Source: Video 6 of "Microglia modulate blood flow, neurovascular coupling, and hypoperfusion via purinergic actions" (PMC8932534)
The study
The authors ask whether microglia, the resident immune cells of the brain, have any part in controlling cerebral blood flow in mice, and whether the microglial purinergic receptor P2Y12R is involved. They use microglia depletion, receptor knockout or blockade, and imaging of blood flow and vessels.

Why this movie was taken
It compares two genotypes during a hypercapnic challenge. In vivo two-photon imaging through a cranial window over the somatosensory cortex of anaesthetised mice, resonant scanner (about 32 Hz acquisition; the movie has fewer frames). Left panel: CX3CR1-GFP (control, P2Y12R present). Right panel: CX3CR1-GFP x P2Y12R KO. Green: GFP in CX3CR1-expressing cells (microglia). Red: Rhodamine B-dextran injected into the blood, filling the vessel lumen. Mice inhale 10% CO2 with normal oxygen from 60 s to 180 s, with a baseline before and a 60 s post-hypercapnia period after. Printed clock runs from 0 to about 243 s, about 0.62 s per frame. No scale bar in the frames.

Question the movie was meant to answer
What do the vessel and the surrounding green cells do before, during and after CO2 inhalation, and do the two genotypes differ?

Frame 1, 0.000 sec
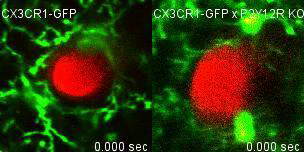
At baseline, in both animals, a cortical vessel is carrying blood through tissue patrolled by microglia. The rhodamine-dextran plasma fills a round lumen in each panel, so each vessel is cut roughly across. It is probably a penetrating arteriole, though nothing here labels smooth muscle to prove it. Endothelium, mural cells and astrocyte endfeet are unlabelled and must lie in the dim rim between lumen and GFP-positive cells.

In the control, a ramified microglial cell sits close to the vessel, and its branched processes skirt the wall, the surveying form expected of resting microglia. In the knockout, two compact GFP-bright bodies lie against or near the vessel, with finer, blurrier processes around it. They could be microglial somata or perivascular macrophages, since CX3CR1 marks both, so their shape cannot yet be put down to genotype.

Inhaled CO2 is known to acidify the tissue and relax arteriolar smooth muscle, widening the lumen and raising flow. P2Y12R senses ADP and guides microglial processes towards its source. The experiment asks whether losing that receptor changes the dilation or the microglial response. The knockout lumen already looks larger, but these are different vessels, so each must be judged against its own baseline.

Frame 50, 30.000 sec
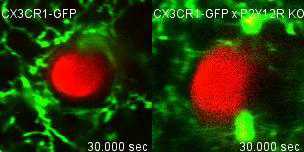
Both vessels hold a steady resting tone, as expected with CO2 still 30 s away. Mural-cell contraction is presumably balancing blood pressure, so the dextran-filled lumen keeps nearly the same outline in each animal. The control lumen is at most marginally wider, which is within what spontaneous vasomotion could produce and gives a sense of how large a CO2 response must be to count.

The microglia keep their somata in place and make only small adjustments at their processes. In the control, the process beside the vessel's upper flank goes from a continuous strand to a more beaded one. In the knockout, the faint processes on the corresponding side become slightly more clumped, and a short bright segment appears farther out by about 20 s. This may be resting surveillance, which in other studies persists without P2Y12R and depends largely on the THIK-1 potassium channel, but a slight focal shift could look the same. The two compact knockout bodies stay put, so their identity remains open.

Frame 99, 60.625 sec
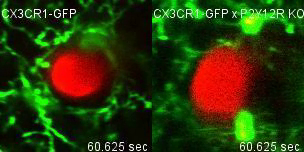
Both vessels reach the start of CO2 inhalation with their resting tone unchanged. Each dextran-filled lumen keeps its diameter within about 2% from 30 to 60 s, which gives each animal a stable baseline. No response is expected yet, because the gas began less than a second ago and must still raise arterial CO2 and acidify the tissue around the smooth muscle.

The control microglia, by contrast, remodel their process tips. Beside the vessel's flank a faint ending becomes a bright, rounded bulb by about 45 s and stays close to the wall, while another rounded bulb appears near the thick branches below. The small loop of processes above was already there at the start and merely persists. The new bulbs are probably surveying tips extending, retracting or moving into the optical plane. Because they precede CO2, such perivascular contacts cannot by themselves count as a hypercapnic response.

In the knockout, the compact bodies stay still and the blurrier processes shift only slightly, too little to infer a motility defect.

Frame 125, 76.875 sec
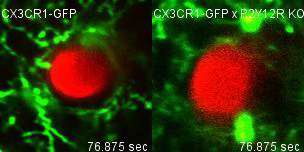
About 17 s into CO2, both vessels are relaxing, the control more strongly. Its dextran-filled lumen is already about 10% wider than at baseline, well beyond the 1–2% resting drift, and the dark gap to the surrounding microglial processes narrows. The knockout lumen has gained about 4%. The control passed a tenth of its later dilation near 67 s and the knockout near 73 s, later than the roughly 6 s onset reported for mouse arterioles given a stronger 20% CO2 pulse, where the wall acidified 3–4 s before it dilated (PMC11369082). Falling pH is thought to lower smooth-muscle calcium and contraction, partly through potassium channels and nitric oxide.

The microglial bulb on the control vessel's flank lengthens into a short finger that now meets the lumen edge. Process extension and the expanding wall could each close that gap; ADP sensing through P2Y12R is possible but untested here. The thick branches and soma-like region hold still, so the perivascular tip is changing most.

In the knockout, the two compact bodies sit slightly farther apart, perhaps displaced by the vessel, though its blurring processes suggest some focal shift. The head start of the control is the first difference between the animals, but with one vessel each it cannot be assigned to genotype.

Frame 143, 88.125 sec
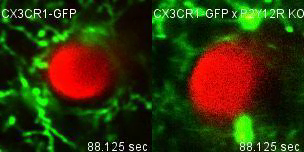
Both vessels are now dilating clearly, 28 s into CO2, as expected if acidification is relaxing their mural cells. The control's dextran-filled lumen is about 17–20% wider than at baseline, having grown on most sides except its lower edge. The knockout lumen has gained about 8–10%, mainly toward its upper and far flanks, and becomes rounder.

The GFP-positive cap over the knockout vessel thins and lifts outward, while the two compact bodies move apart on opposite sides, the gap between them now about a tenth wider than at rest. A lateral shift of the tissue would carry both bodies the same way, so the wall is probably pushing its neighbours, although some focal change could still contribute.

The control's flank microglial finger stays at the wall but becomes shorter and blunter, with its tip displaced outward. The vessel may be pushing it back or the process may be retracting, which weakens the idea of active extension toward the vessel. The thick branches barely move.

Measured against its own baseline, the knockout is dilating about half as much as the control. A weaker response without P2Y12R would look like this, but so would an ordinary difference between two vessels. Peak size and recovery remain to be seen.

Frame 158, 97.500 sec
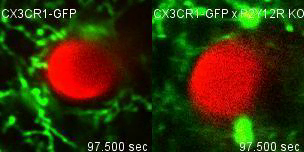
The control arteriole (if that is what it is) is dilating at its fastest around now, 37 s into CO2, so its mural cells are probably still losing tone as acidosis builds. Its dextran-filled lumen is now about 26–30% wider than at baseline, with the largest gains on its upper and far flanks, while the lower edge hardly moves. This lopsided growth may reflect uneven resistance from surrounding tissue or a vessel crossing the plane obliquely; the far edge is dim, so the exact width there is uncertain.

The control microglial finger keeps touching the advancing wall and is shifted slightly outward with it, while the beaded processes above also ease away. The thick branches stay put. Passive displacement by the vessel explains this better than new process growth.

The knockout lumen also widens, to about 11–13% above baseline, mainly along its upper and far flanks, and the compact bodies separate slightly more. The control is therefore pulling further ahead in relative terms while both vessels still expand. One vessel per animal cannot show whether the missing receptor causes the gap, and process behaviour does not separate the genotypes.

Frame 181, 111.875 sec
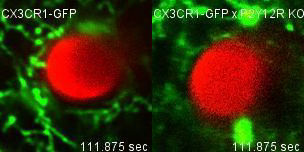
The control vessel is still relaxing 52 s into CO2, while the knockout's dilation is slowing. The control's dextran-filled lumen has reached about 33–40% above baseline, growing again upward and toward its dim far side, with little gain at its lower edge. Continued loss of mural tone under acidosis is the likely cause.

Control microglia seem to be carried by the wall. The blurred GFP-positive patch above the vessel is lifted and flattened, and the beaded processes and flank finger ease outward together. The finger keeps its contact, and no new process grows toward the vessel. Structures below it barely move, matching the lopsided expansion.

The knockout lumen gains only about 2–3% more, reaching roughly 14–16% above baseline, and mostly shifts slightly toward its far side. Its GFP-positive cap lifts and the compact bodies part a little more, so some expansion or focal change may continue despite the blurred rim. The time courses now differ in shape as well as size, with the control still dilating as the knockout levels off, but one vessel per genotype cannot attribute that to P2Y12R.

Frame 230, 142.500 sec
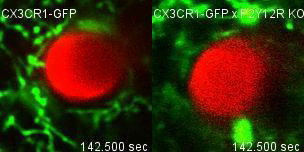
The control vessel keeps relaxing 82 s into CO2, but slowly, so its mural cells are probably approaching a new, lower tone. Its dextran-filled lumen, now about 38–46% wider than at baseline, gains most on the upper side, where the GFP-positive patch is lifted farther, and only slightly elsewhere. The knockout levelled off earlier: its lumen reached about 15–17% above baseline by roughly 118–124 s and has stayed there, while its cap rises a little and the lower compact body stays nearly put. The difference in relative dilation has therefore widened, although neither vessel shows early recovery while CO2 continues.

The control microglial finger stays at the wall, but from about 127 s its base swells into a rounder bulb as the side branch below it thins. The beads above draw into a more continuous row along the vessel's shoulder. This reshaping goes beyond simple pushing, so process remodelling is probably involved, though tilting into the optical plane could contribute. Similar bulbs formed before CO2, so it cannot be called a hypercapnic or P2Y12R-dependent response.

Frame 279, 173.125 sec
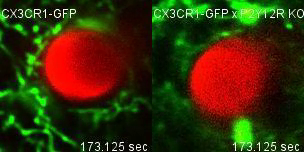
Both vessels are close to a dilated plateau 113 s into CO2, with mural cells probably near the lowest tone this stimulus will produce. The control's dextran-filled lumen still creeps upward, slightly flattening the GFP-positive patch above it, to about 40–49% above its baseline diameter, but gains little elsewhere. The knockout lumen stays near 16–17% and mainly shifts slightly toward its far side. Neither has begun to constrict while the gas continues, so both sustain their dilation with or without P2Y12R, at different heights.

The control microglia continue to remodel at the wall. The flank finger thins and shortens, mostly after about 158 s, until its tip barely reaches the lumen edge, while the branch below its bulb lengthens and the faint strand running up toward the beads becomes brighter and knobbly. The near flank hardly moves here, so pushing alone is a poor explanation; contact is probably being redistributed, or processes are tilting through the plane.

In the knockout, the cap sharpens into a thin strip along the wall while the compact lower body stays put, which a small focal change could explain.

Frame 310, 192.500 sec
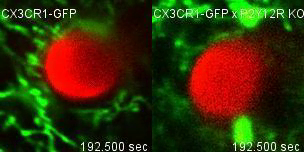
Both vessels start to regain tone after the CO2 stops at 180 s. They hold their dilation until about 186 s, probably because CO2 must first clear from the lungs, blood and tissue before pH rises and smooth muscle contracts again. The control's dextran-filled lumen then shrinks, slowly at first and faster after about 189 s, mainly at its upper and far edges, where it had expanded most. The near flank barely moves.

The knockout lumen also narrows at those edges. It loses less in absolute terms, but each vessel has now given back a similar share of its own dilation, about 15–18%. Its two compact bodies move back toward each other, reversing their earlier parting and supporting passive displacement by the wall.

Control microglial processes beside the upper flank blur and smear as the vessel shrinks, and the strand between the beads fades while the lower branches stay recognisable. Local tissue recoil through the focal plane explains this better than rapid retraction, though some retraction is possible. Recovery therefore begins at the same time and proportional pace in both animals.

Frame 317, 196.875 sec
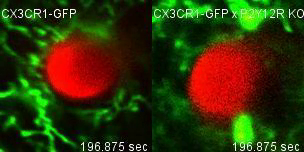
Both vessels regain tone quickly about 17 s after CO2 ended, probably as clearing CO2 lets pH rise and mural cells contract. The control's dextran-filled lumen loses about a tenth of its baseline diameter within some 4 s, mainly from its upper and far edges. Its near flank now also pulls in a little, while the lower edge stays put. The knockout lumen also narrows, mostly at its upper and far edges. Each vessel has given back about two-fifths of its own dilation, so recovery is in step despite the control's larger excursion, although the knockout's far rim is blurred.

Control microglial processes follow the retreating wall. The GFP-positive patch above descends and brightens, and the fine processes at the upper shoulder draw into streaks angled toward the vessel, while the flank bead shifts slightly inward. Moving together with the wall, they are more likely pulled by recoiling tissue than growing, though some are probably also re-entering focus. The knockout's compact bodies move closer together again, further supporting passive displacement. P2Y12R loss has not visibly prevented re-constriction.

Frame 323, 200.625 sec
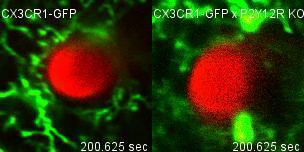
Both vessels are constricting at close to their fastest pace about 20 s after CO2 ended, which fits mural cells regaining tone as tissue pH recovers. The control's dextran-filled lumen draws down from its upper edge and in from its near flank and dim far side, while the lower edge remains almost fixed; it is still about 13–17% wider than at baseline, with roughly two-thirds of its dilation undone. The knockout lumen narrows mainly at its upper and far edges, to about 3% above its baseline, so it has undone about four-fifths of its smaller dilation. Its two compact bodies move closer again. Re-constriction is not slowed without P2Y12R in this vessel.

Control microglia now follow the wall unevenly. At the upper shoulder, the streaked processes shorten into brighter beads and shift toward the vessel, and the GFP-positive patch above sharpens, probably through recoil and return into focus. The flank bead, however, hardly moves as the lumen retreats, so a narrow dark gap widens between them. That gap should contain the unlabelled wall, which thickens as a vessel constricts, so it need not mean that the microglial process has lost contact or retracted.

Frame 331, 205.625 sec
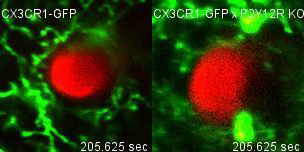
Both vessels are still constricting about 26 s after CO2 ended, but the knockout is now passing below its starting size. Its dextran-filled lumen narrows mainly at its far and upper far edges and is about 3% smaller than at baseline. Its mural cells may be regaining more tone than they had at rest, although the blurred far rim makes a small change of plane possible. Its compact bodies edge closer. The control lumen loses most from its upper edge and less from its near flank and dim far side, over a nearly fixed lower edge, and remains about 5% wider than at baseline.

In the control, the microglial flank bead gains a slender arm that follows the retreating wall toward the upper shoulder, appearing from about 202 s and brightening. The gap noted at 200 s therefore does not show retraction. Microglial processes elsewhere typically extend only a few micrometres per minute, and a similar strand ran there at baseline, so an arm appearing over a few seconds was more likely drawn back into the focal plane by recoiling tissue than newly grown. The thick branches below hardly move, so this repositioning is confined to the part of the wall that is retreating most.

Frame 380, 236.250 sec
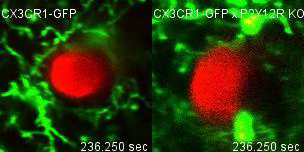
The two vessels part ways as they settle, up to 56 s after CO2 ended. The knockout overshoots its re-constriction: its dextran-filled lumen falls to about 9–10% below baseline diameter near 213–218 s, then partly reopens to about 5–6% below. Nearly all of the loss is at its far flank, while the near flank stays put. Mural tone rebounding above its resting level would explain this, but that rim is blurred and nearby processes look different from baseline, so a small change of plane could exaggerate it. The control stops near its starting size at about 210–213 s and then widens slightly, to about 4% above baseline, without any undershoot. The knockout's upper compact body edges toward the vessel while the lower one stays put.

With the wall quiet, the control microglia keep reshaping. The bright flank bead gradually dims, its arm becomes a smoother strand along the upper shoulder, and the small beads below it merge into a thicker clump from about 221 s. The soma-like region also becomes bulkier and knobblier. Wall recoil can hardly drive this now, so process motility probably contributes, although slow focal drift remains possible. Similar rearrangement preceded CO2, so it looks more like ongoing surveillance than a recovery response. Re-constriction can clearly proceed without P2Y12R; whether the overshoot has anything to do with the receptor cannot be judged from one vessel.

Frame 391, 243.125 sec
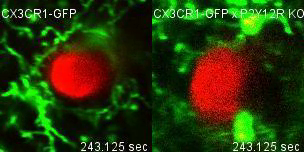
Both vessels change little in the last seconds, 63 s after CO2 ended, but neither sits exactly at its starting size. The control's dextran-filled lumen holds about 4% above baseline, and the knockout's about 4–6% below after its undershoot, with only a slight, noise-level gain at its blurred far rim. Mural-cell contraction is probably balancing blood pressure again, although the knockout may still be creeping back toward rest.

The microglia are nearly still too. In the control, the clump, the soma-like region and the strand along the upper shoulder keep their arrangement with only slight changes in brightness. The knockout's compact bodies do not move, and the gap between them matches baseline, as expected if the wall had been displacing them.

Over the whole movie, both vessels dilated under CO2, plateaued and re-constricted on a similar schedule, so P2Y12R is not strictly required for either phase. The knockout dilated less than half as much relative to its own baseline, levelled off earlier and undershot afterwards. A weaker response without the receptor would fit, but testing that needs many vessels and animals. No microglial movement here can be tied specifically to P2Y12R.

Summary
Mural cells set the calibre of cortical vessels, and CO2 is known to acidify tissue and relax them. Here the dextran-filled lumens (probably penetrating arterioles) held steady from 0 to 60 s, then widened, the control reaching a tenth of its rise near 67 s and the knockout near 73 s. The knockout levelled off by about 118–124 s; the control reached nine-tenths of its rise near 129 s and crept upward until the gas ended. Both held until about 186 s, then re-constricted quickly, each undoing half its dilation by about 198 s. The control returned to within a few per cent of baseline by about 210 s. The knockout fell about 9–10% below baseline near 213–218 s and partly recovered to about 4–6% below.

GFP-positive cells mostly moved with the wall. In the control, the patch above the vessel lifted and flattened, then descended. In the knockout, two compact bodies parted by about a quarter of their resting gap and came back together. Control microglial processes also changed shape beside the wall before, during and after CO2, so ongoing surveillance, tissue movement through the focal plane and any CO2 response cannot be separated. No process growth could be tied to P2Y12R.

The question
Partly answered. Both vessels dilated and re-constricted, so neither phase strictly requires P2Y12R. Relative to its own baseline, however, the control dilated more: at 142.5 s its mean diameter is up by about 38–46%, depending on where the dim edge is drawn, against about 15–17% in the knockout. The control leads throughout, with about 10% against 4% already at 76.9 s. Recovery starts together and proceeds at a similar proportional pace, but only the knockout undershoots. The smaller dilation fits other work in which P2RY12-deficient mice had a weaker blood-flow response to CO2 (PMC8421455). Blurred far rims, different baseline sizes, possible focal change and one vessel per genotype prevent a firm conclusion. Microglia showed displacement and process remodelling, with no clear genotype-specific behaviour.

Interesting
1. Dilation was lopsided: the control's lower edge moved hardly at all while its upper edge travelled about half the resting diameter. Surrounding tissue or uneven mural-cell cover may resist expansion, or the vessel may cross the plane obliquely. The asymmetry is clear, its cause uncertain. Volumetric imaging with a mural-cell reporter would test this.

2. The knockout's undershoot was confined to its far flank (205.6 to 243.1 s). Mural tone rebounding above rest is possible, but a change of plane at a blurred rim could mimic part of it. Confidence is low to moderate. Repeated challenges imaged as stacks in both genotypes would separate these. The two compact bodies also carry signal in the dextran channel. Bright microglial processes in both animals show some too, so detector bleed-through is likely, and the bodies cannot be called perivascular macrophages without CD206 and TMEM119 staining.

3. The control microglia ended with a bulkier soma-like region and a more continuous strand along the vessel's shoulder than at baseline (0 versus 243.1 s). This could be a lasting response to hypercapnia, ordinary surveillance or focal drift. Confidence is low to moderate. Image stacks with time-matched normal-air controls, with and without P2Y12R blockade, would separate these.

